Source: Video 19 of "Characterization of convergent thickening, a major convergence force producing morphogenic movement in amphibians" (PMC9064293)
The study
The authors study convergent thickening, in which the involuting marginal zone (IMZ, a ring of tissue around the vegetal endoderm) narrows around its circumference and thickens when explanted. They use explants, mechanical tests and live imaging to ask what drives it.

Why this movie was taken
To view the outlines and motility of individual deep IMZ cells at high resolution at two stages. At the 2-cell stage one cell was injected with Alexa-555 dextran (red) and the other with Alexa-488 dextran (green), so descendants of each carry a fluorescent fill. Explants of deep IMZ were imaged where the two colours meet, by laser scanning confocal microscopy at 60X, 3–5 µm deep. Two movies are side by side: left, around Stage 9.5 (64 to 49 min before the onset of gastrulation); right, around Stage 10 (2 min before to 15 min after onset). 30 s per frame; no clock is printed. Scale bar 20 µm. No drug or genetic treatment is stated.

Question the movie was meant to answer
How do deep IMZ cells behave at each stage (shape, outline, movement, division, gaps between cells), and does this differ between the stages?

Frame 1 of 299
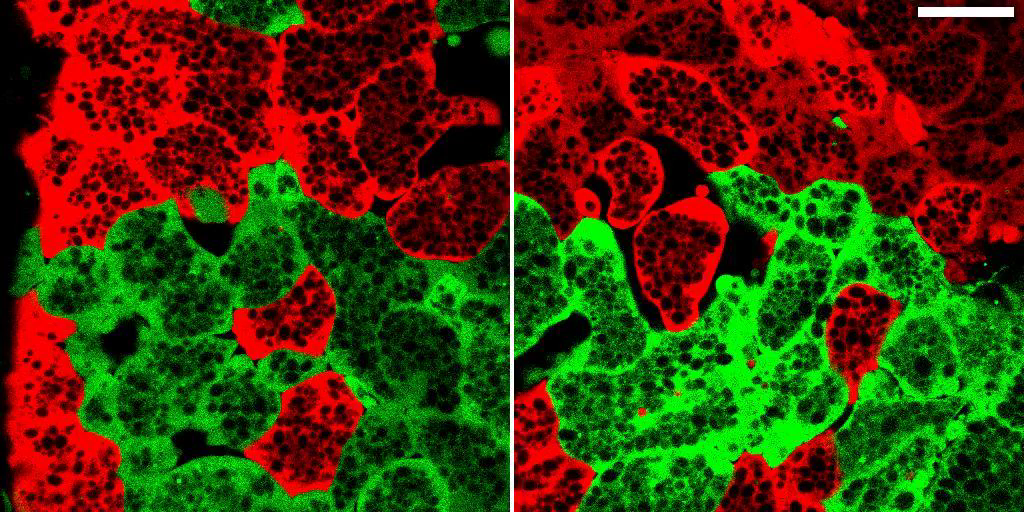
These are deep cells of the involuting marginal zone, large, yolk-rich, mostly prospective mesodermal cells that lie beneath the superficial epithelium. The Alexa-555 and Alexa-488 dextrans fill the cytoplasm of descendants of the two first blastomeres, so cell outlines stand out where the lineages meet; the many dark round inclusions are mainly yolk platelets, which exclude dextran. In the embryo this ring narrows and thickens around the blastopore. Deep cells could contribute by changing shape, exchanging neighbours or enlarging their mutual contacts, perhaps through stronger adhesion or altered cortical tension. The movie compares their behaviour about an hour before gastrulation (left) with that at its onset (right).

At the earlier stage, most cells are broad and closely apposed, with small fluid-filled gaps mainly where several cells meet, and fine processes project from the free margin. At onset, the tissue is also largely packed, but one Alexa-555 cell tapers into a sizeable gap beside a rounder neighbour, and small rounded protrusions, possibly blebs, border the space. Isolated Alexa-555 cells among Alexa-488 neighbours suggest earlier mixing, although they may join their clone out of plane. One frame cannot show motility, or whether these differences reflect stage or local variation.

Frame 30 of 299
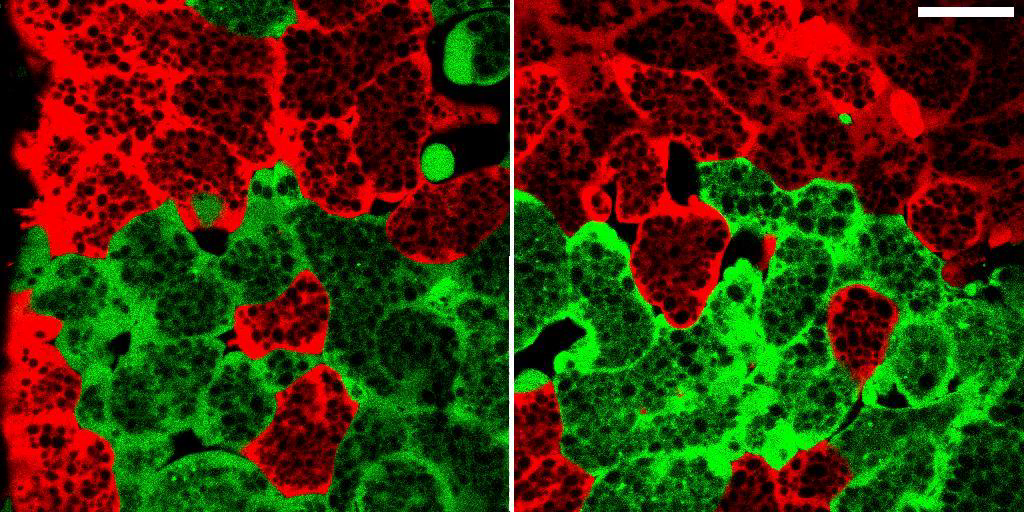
Deep cells at both stages are remodelling their contacts and pushing out rounded protrusions while largely keeping their neighbours. If the 299 frames span the stated 15–17 minutes, this interval is only about 1.5 minutes. At onset, the tapered Alexa-555 cell and its Alexa-488 neighbour close most of the cleft between them. The rounder Alexa-555 cell extends a dextran-rich, yolk-poor lobe, then flattens against the tapered cell, shrinking the larger gap. Adhesion spreading along the contact probably helps, perhaps with reduced cortical tension there. Closure is not universal: a small space widens near the tailed Alexa-555 cell.

At the earlier stage, a rounded Alexa-488 lobe advances into the gap near the free edge, followed by yolk-bearing cytoplasm behind its clear cap, and a second yolk-free profile appears nearby late in the interval. Their shape suggests blebs, pressure-driven bulges that yolk enters later, although the second could have moved into the optical plane. One interior gap narrows, so gap closure is not unique to onset.

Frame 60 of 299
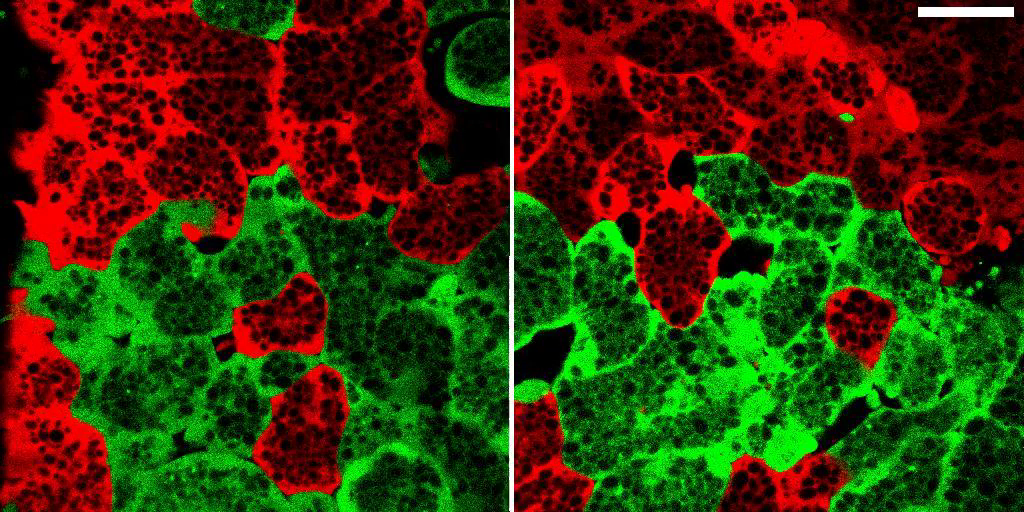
Deep cells at both stages are still extending and withdrawing protrusions on a timescale of roughly half a minute, with no division or clear neighbour exchange. At the earlier stage, the Alexa-488 cell by the free space loses its yolk-free cap, forms another on its flank, and later carries a clear rim along its underside. This resembles the circumferential blebbing ("circus movement") of loosely attached amphibian blastomeres, probably driven by cortical detachment and pressure. The second profile dims and shrinks, through retraction or leaving the plane. A slender Alexa-555 arm withdraws, joining two spaces.

At onset, a slit between Alexa-555 cells fills abruptly with yolk-poor cytoplasm, leaving a rounded pocket beside the Alexa-488 neighbour; the gap above the tapered cell also shrinks, consistent with spreading contacts. However, the tailed Alexa-555 cell becomes blunter while the cleft below it widens, and the Alexa-488 lobe beside the tapered cell flattens. Contacts are thus being gained and lost, without clear net closure yet.

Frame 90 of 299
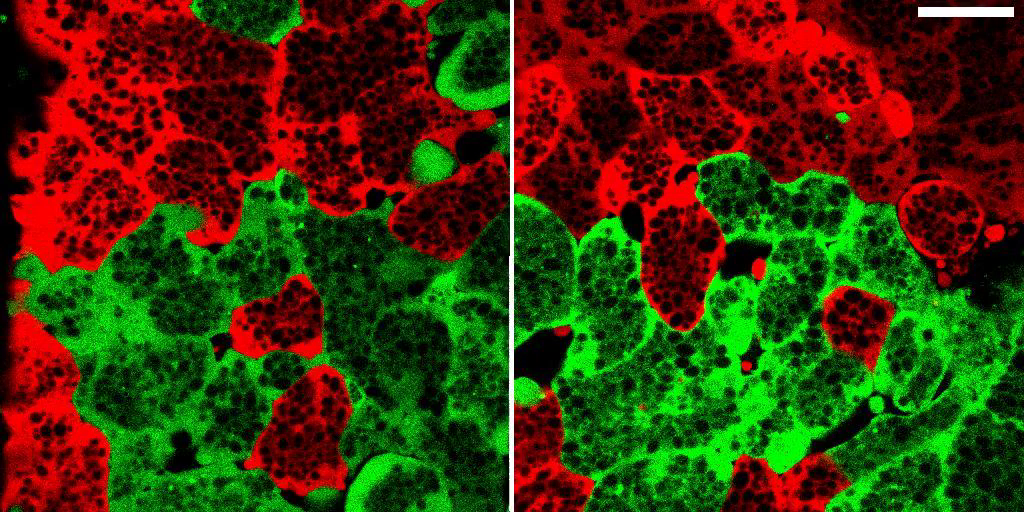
Deep cells at the earlier stage are filling a space by bulging into it from several sides, and the part of that space in view falls from about 210 to 40 µm² in 1.5 minutes. The dimmed Alexa-488 profile reappears abruptly, within one 30 s step, as a bright, rounded, yolk-free lobe, either reinflated like a bleb or moved back into the optical plane. The Alexa-555 arm re-extends across the space, while the cell at its edge carries a yolk-free cap on its upper side, then its flank, then its underside in successive scans. This strengthens the circus-movement reading, and the Alexa-488 cell at the lower edge shows a similar shift of its clear rim. The gap beneath a hooked Alexa-555 process closes, but another among Alexa-488 cells enlarges.

At onset, Alexa-555 cytoplasm bulges into the gap above the tapered cell and shrinks it. Small rounded Alexa-555 profiles lie in other spaces. One swells in the central gap on the tapered cell's flank, probably a protrusion cut in cross-section; a tinier one was already lodged between Alexa-488 cells when a second, lower gap opened around it, so a fragment is also possible there. The pocket on the tapered cell's other side persists and elongates. Most neighbours stay together, and gap filling remains reversible at both stages.

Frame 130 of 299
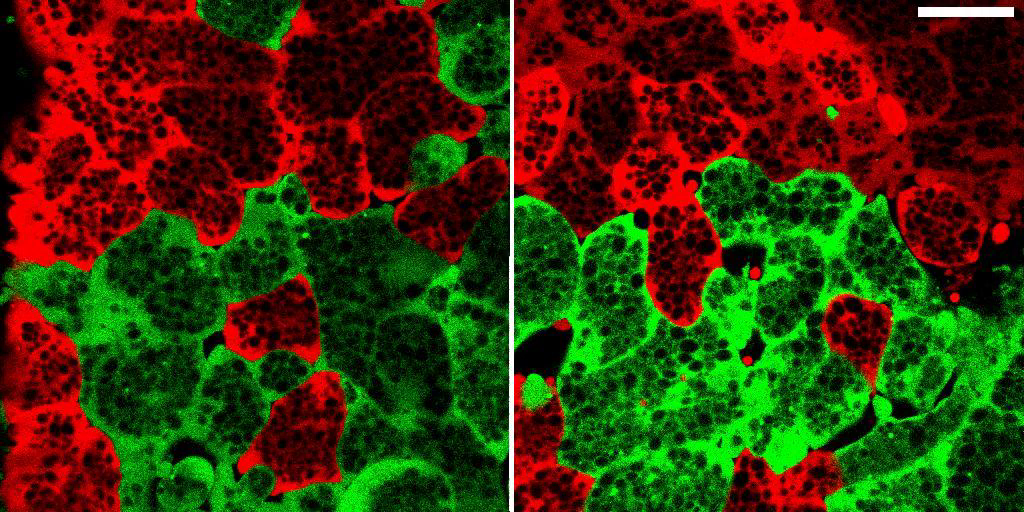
Deep cells at the earlier stage finish closing the largest space in view: the blebbing Alexa-488 cell broadens against its Alexa-555 neighbours until almost no open space is left around it. The isolated yolk-free lobe nearby takes on a mottled texture, as though yolk is entering, while the space beside it nearly closes. Elsewhere, the gap among Alexa-488 cells widens for about a minute, until a rounded Alexa-488 profile with a yolk-poor rim abruptly occupies much of it, leaving a dark crescent. Its sparse granules suggest a small cell or a lobe sliding into the gap, perhaps from out of plane. The hooked Alexa-555 process rounds into a blunt front. A slight focus shift may exaggerate the last changes.

At onset, the tailed Alexa-555 cell reverses its earlier blunting, as its narrow tip grows from about 3 to 6 µm and reaches the cleft below. The pocket beside the tapered cell shrinks, and a yolk-poor Alexa-488 bulge presses into that cell's flank, narrowing its tip. The Alexa-555 profile in the central gap dims and then returns smaller, favouring a protrusion crossing the plane over a trapped fragment. The long slit narrows, yet a cleft opens beside the round Alexa-555 cell at the open space, so contact gain is still local.

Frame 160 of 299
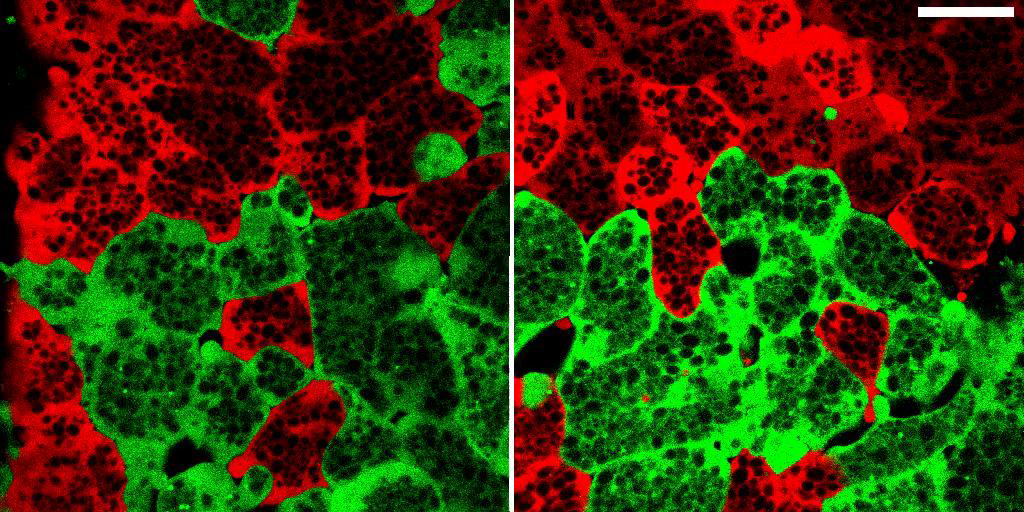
Deep cells at onset are still probing between their neighbours. The tailed Alexa-555 cell extends further: its tip becomes a yolk-poor stalk about 10 µm long with a swollen end, wedged past a small Alexa-488 lobe into the cleft while the yolk-filled body stays behind. This could be active protrusion guided by adhesion, or cytoplasm squeezed into a narrow space. A rounded Alexa-555 bulge enters the same cleft from the opposite side, then largely withdraws. The pocket beside the tapered cell nearly closes, and the cleft beside the round Alexa-555 cell at the open space narrows as a yolk-dense Alexa-555 cell comes into the plane next to it. The central gap rounds up after losing its small Alexa-555 profile, and a slit elsewhere widens.

At the earlier stage, the Alexa-488 bulge subsides and its gap reopens, so that filling was transient, and the Alexa-555 cell beside that gap pushes a clear, rounded tip into it. The mottled lobe forms and quickly loses a clear cap, as expected of blebbing. An Alexa-488 cell whose tip had reached an Alexa-555 neighbour draws back, leaving a slit between two large Alexa-488 cells with yolk-poor zones facing it. This is a local change of contacts; neither stage shows a clear division or neighbour exchange.

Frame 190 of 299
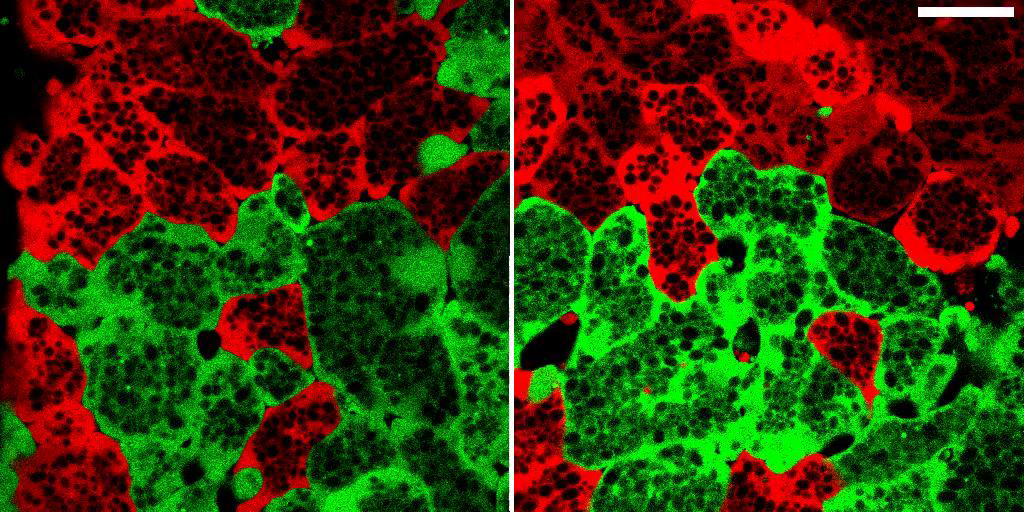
Deep cells at onset also show circus-like blebbing, so this behaviour is not confined to the earlier stage. The round Alexa-555 cell beside the open space abruptly forms a broad, yolk-free cap. Within about a minute the cap shifts toward the Alexa-488 neighbour and spreads as a crescent around the yolk-filled interior. This probably reflects local cortical detachment followed by pressure-driven flow of clear cytoplasm, here largely where neighbours do not constrain the cell.

The tailed Alexa-555 cell loses its swollen tip and its stalk shortens from about 10 to 6 µm, so wedging was temporary; the adjacent Alexa-488 lobe also disappears. A small Alexa-555 profile appears in the central gap for one scan, and the gap ends smaller as an Alexa-488 bulge enters it. The lower gap, which holds its own tiny Alexa-555 profile, widens.

At the earlier stage, the reopened gap among Alexa-488 cells narrows greatly, and the Alexa-555 cell beside it withdraws its clear tip. A lobe beside another Alexa-555 cell retracts, leaving a rounded space. The slit between the two large Alexa-488 cells now runs past both yolk-poor zones, so these are already separate cells in this plane. Protrusion and contact loss continue at both stages, without a complete neighbour exchange.

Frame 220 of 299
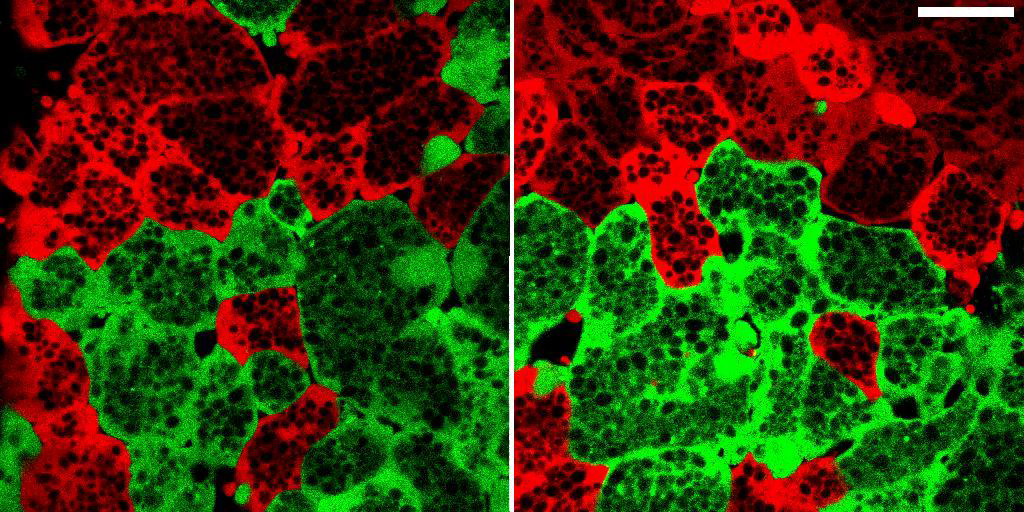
Deep cells at onset are filling spaces in bursts, each lasting a scan or two. The bulge in the central gap withdraws and leaves it open. In the lower gap, a small Alexa-488 lobe enters and partly withdraws, then a much larger, yolk-poor lobe fills nearly all of it within one 30 s step, leaving a thin dark crescent. Its rounded front and sudden appearance suggest pressure-driven blebbing rather than slow crawling; adhesion would be needed to keep the space closed, which this interval is too short to show. The round Alexa-555 cell's clear crescent thins as yolk spreads toward its edge, while the cell broadens against its Alexa-488 neighbour and pushes a fresh lobe into the open space. The tailed cell continues retracting to a short, blunt tip.

At the earlier stage, two Alexa-555 cells separate at their junction with the upper Alexa-488 cell, widening a triangular gap, and slits open along contacts with the large Alexa-488 cells, including beneath their facing yolk-poor zones. A lower gap extends toward a rounded Alexa-488 profile, which shrinks. Contact loss is more conspicuous here over this interval, but the sample is too small to establish a stage difference.

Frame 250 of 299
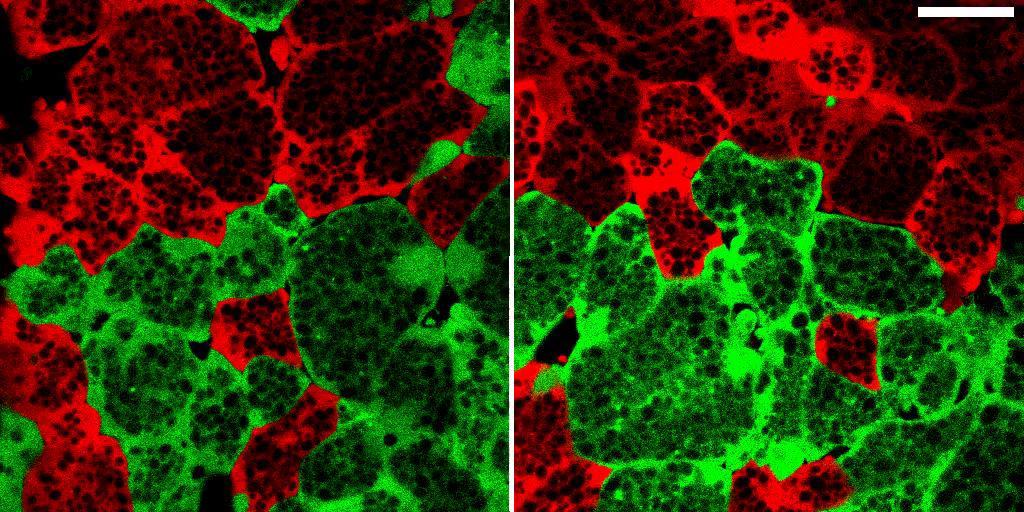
Deep cells at onset are converting some spaces into cell contacts, though not everywhere. The central gap on the flank of the tapered Alexa-555 cell narrows to a slit as yolk-poor Alexa-488 cytoplasm bulges into it. The isolated Alexa-555 cell draws in its remaining tail and becomes more angular while the space near its tip shrinks; its cross-section also shrinks, so it may be sinking out of the plane. The round Alexa-555 cell at the open space broadens and loses its clear crescent as yolk fills its edge, and a bright Alexa-555 lobe among its clone-mates flattens into a thin arc. Adhesion spreading after blebs subside would explain this, although cells sliding through the optical plane could contribute. In the lower gap, however, dark crescents reopen around the Alexa-488 lobes, so its filling was only partly kept.

At the earlier stage, the triangular gap lengthens into a slit that an Alexa-555 lobe enters. The slit between the two large Alexa-488 cells widens into a cleft beneath their facing yolk-poor zones, with a small process inside. The rounded Alexa-488 lobe tapers between its neighbours. No division or clear neighbour exchange is visible.

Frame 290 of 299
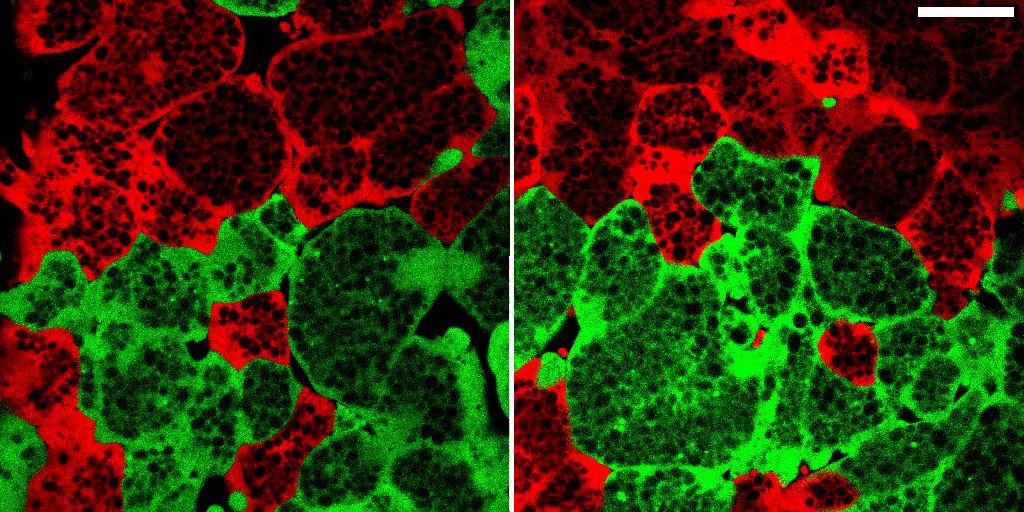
Deep cells at the earlier stage lose contacts and round up over roughly two minutes. The cleft beneath the two large Alexa-488 cells broadens and spreads beside a rounded Alexa-488 lobe, and one of the pair peels away from its Alexa-555 neighbours along its other flank. Among the Alexa-555 cells, one large cell becomes almost circular as a slit opens along its upper contact, and the space above widens. More than half of the gain in open area comes in the last 30 s step. Cortical tension temporarily outweighing adhesion would explain this, although movement through the optical plane could exaggerate it. Above the cleft, the boundary between the pair's yolk-poor zones, an open slit minutes ago, becomes almost undetectable. The cells are probably pressing closer there; a division seen as the plane drifts is less likely but not excluded.

At onset, most neighbours stay packed. The yolk-dense Alexa-555 cell also rounds up, but it bulges beside the upper Alexa-488 cell and the slit along its lower edge closes. An Alexa-555 profile returns to the lower gap and elongates; a process or a trapped fragment would look alike. Contact retention now looks greater at onset, but earlier reversals keep that comparison tentative.

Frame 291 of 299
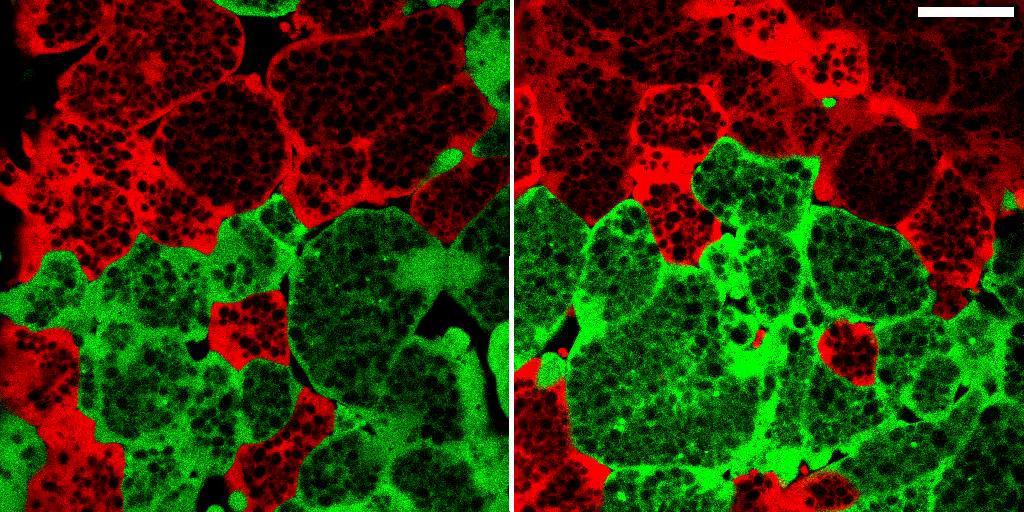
Deep cells show no change in shape, contacts or protrusions over this interval at either stage, because both frames show the same scan: each scan is held for about ten movie frames. The cleft beneath the two large Alexa-488 cells, the rounded lobe beside it and the small Alexa-555 profile in the lower gap at onset therefore keep their outlines, and this tells us nothing about whether contacts are stable or the tissue has become quiet.

The earlier-stage Alexa-488 pair still has mirror-image yolk-poor zones meeting above the cleft, with almost no visible boundary between them. That symmetry could recall late cytokinesis, when yolk-free cytoplasm can lie on either side of a new membrane. But an open slit separated these zones several minutes earlier, so two neighbours pressing clear cytoplasm together is the simpler reading. A same-label fill cannot show whether a membrane lies between them.

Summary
Deep IMZ cells are yolk-rich cells whose packing probably depends on a balance between adhesion, which spreads contacts, and cortical tension and pressure, which round cells and drive blebs. The movie holds 30 scans of ten frames each, so at 30 s per scan it spans 14.5 min. At both stages, cells pushed yolk-poor lobes into gaps, let yolk follow and withdrew them, often within 30–60 s.

At Stage 9.5, an Alexa-488 cell showed circus-like blebbing by 3 min and then broadened, so the largest space (about 250 µm² in view) was almost gone by 6.5 min. Interior gaps also shrank at first. From about 9.5 min contacts opened again, and by 14.5 min several cells had rounded and separated.

At Stage 10, large gaps around the tapered Alexa-555 cell shrank within 1.5–8 min and were nearly closed by 12.5 min. The isolated Alexa-555 cell extended a 10 µm tail by 7.5 min, then retracted it. Circus-like blebbing appeared near 8.5 min. A lower gap among Alexa-488 cells filled abruptly at 11 min and partly reopened. The packed state mostly persisted. Convergent thickening itself was not visible.

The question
The movie answers this partly. At both stages cells bleb, probe gaps and mostly keep their neighbours (frames 60–190). No division was clearly seen. One local contact change occurred at Stage 9.5, where an Alexa-488 tip withdrew from an Alexa-555 cell and two large Alexa-488 cells came to face each other (140–190).

The clearest difference is the course of the gaps. Stage 9.5 cells close spaces and then lose contacts: interior gaps fall from roughly 100 to 30 µm² or less, then reach about 170 µm² (1, 60–90, 290). Stage 10 gaps fall by about two-thirds, from over 200 to about 70 µm², despite local reversals (1, 160, 290). Rounding is not confined to Stage 9.5, since one Stage 10 cell also rounds (270–290). The Stage 10 trend fits models in which unpolarized motility maximizes high-affinity contacts (PMC5896886). Gap area does not measure adhesion, however: in other Xenopus gastrula tissue, gaps can enlarge without a loss of adhesion strength (PMC12448319). One field per stage, a single shallow plane, focus drift and different starting gaps prevent a firm conclusion.

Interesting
1. Yolk-poor caps move around cells beside open space at both stages (frames 50–90, 170–200). Blebs may help start contacts that adhesion then keeps. I am confident of the bulges, less of the mechanism, and 30 s sampling may join separate blebs. Image membrane and F-actin in 3D, and test mild myosin or Arp2/3 inhibition against C-cadherin knockdown.

2. A large Stage 9.5 Alexa-488 pair has facing yolk-poor zones. An open slit separates them at 160–190, then fades while a cleft widens beneath (200–291). The contact seems to tighten in one place as it opens in another. Late cytokinesis seen through a drifting plane is possible but less likely; confidence is low to moderate. Histone and membrane labels in z-stacks would decide.

3. Two kinds of small Alexa-555 profile lie among Alexa-488 cells at Stage 10. One comes and goes in the central gap (90–170), as a protrusion would. The other stays near one place in the lower gap through most of the movie, so a trapped fragment is as likely as a stable process. Fast z-stacks of sparsely membrane-labelled cells would show whether each connects to a cell.

